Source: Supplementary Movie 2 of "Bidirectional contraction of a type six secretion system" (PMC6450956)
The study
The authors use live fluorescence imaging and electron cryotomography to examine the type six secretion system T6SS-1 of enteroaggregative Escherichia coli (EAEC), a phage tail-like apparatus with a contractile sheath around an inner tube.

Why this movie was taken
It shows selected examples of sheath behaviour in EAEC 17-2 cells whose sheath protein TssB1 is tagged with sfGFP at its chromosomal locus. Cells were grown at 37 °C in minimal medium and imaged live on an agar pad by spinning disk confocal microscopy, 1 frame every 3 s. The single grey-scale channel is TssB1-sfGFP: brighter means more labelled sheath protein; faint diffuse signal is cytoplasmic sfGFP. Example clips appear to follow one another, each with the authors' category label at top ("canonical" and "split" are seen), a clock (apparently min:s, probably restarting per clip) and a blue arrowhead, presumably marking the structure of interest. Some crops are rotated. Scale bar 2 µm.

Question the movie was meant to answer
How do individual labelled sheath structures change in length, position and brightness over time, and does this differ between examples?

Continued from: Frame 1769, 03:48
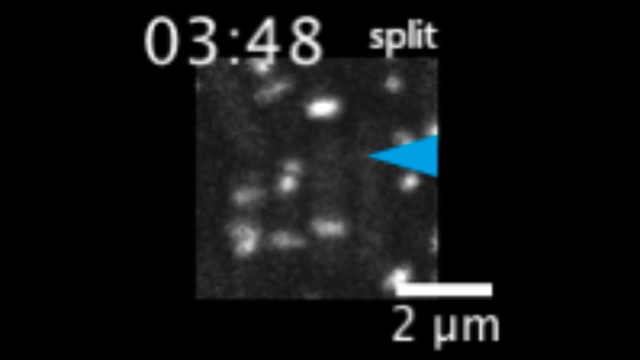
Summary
EAEC's T6SS-1 builds a TssB1 sheath across the cell from one side, holds it extended, contracts it, then recycles it. Marked sites usually began with diffuse TssB1. In the first canonical example a focus at 00:45 reached the cell width (about 0.8 µm) by 01:48, was shorter and brighter by 04:39, and had gone by 05:33. The second and third canonical sheaths contracted by 06:09 and 03:42.

"Opposite" sheaths collapsed toward the end they grew toward, by 08:18, 05:42, 03:00, 06:24, 09:24 and 07:27 in examples one to six. In the sixth a small piece stayed near the starting end.

"Split" sheaths became two spots about 0.5 µm apart: by 06:03 in the first, 02:51 in the second and 02:00 in the third. Probably, which attachment held (baseplate, distal clamp or both) set where TssB1 ended up. Contracted sheaths mostly vanished within about 40–60 s, and diffuse signal often rose, fitting ClpV recycling.

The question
The movie largely answers this. Growth is alike in all three categories: one end stays put while the other advances, usually for 30–90 s. The end state differs. Canonical sheaths shorten toward the side where growth began, and in all six opposite sheaths the starting end draws in while the far end holds. Split sheaths keep a spot near each end. Canonical and opposite sheaths brighten about 1.4–2-fold on shortening; split fragments brighten little. The hold ranges from almost none (second split) to about eight minutes (fifth opposite), with overlap between categories.

In the paper's non-contractile-sheath movie no sheath brightened abruptly over 13 minutes, which supports contraction as the cause here. Contraction itself is shorter than the 9 s spacing examined, and selected clips give no frequencies. Anchors, tube and secretion are unlabelled, so mechanism and successful firing remain untested.

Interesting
1. Sheaths in one cell fire independently. In the third canonical example the adjacent rod stays extended as the marked one contracts, and in the second opposite example a second rod fires over a minute later. This suggests local triggering, perhaps through envelope contact. Moderately sure; test with a labelled baseplate and local mechanical or prey-cell contact.

2. Opposite and split may be one event with a different break point. The sixth opposite sheath leaves a small piece near its start (07:27), and split fragments can be unequal (second) or slip apart along the cell (third, 02:27). Fairly sure of rupture, less sure of cause. Co-label TssK and TagA and image at millisecond intervals. In earlier work on E. coli, TagA was needed for contraction toward the distal end (PMC6745524), so a tagA mutant should lose both.

3. Soluble TssB1 may limit assembly. The diffuse signal falls by about 40% as two sheaths form (third opposite, by 01:03), and a rod of about 1.2 µm forms along the cell axis (second split, 04:57), so the cell's width may normally limit length. Moderately sure; photoconvert TssB1 to track reuse, block new synthesis, and measure sheath length in widened cells.

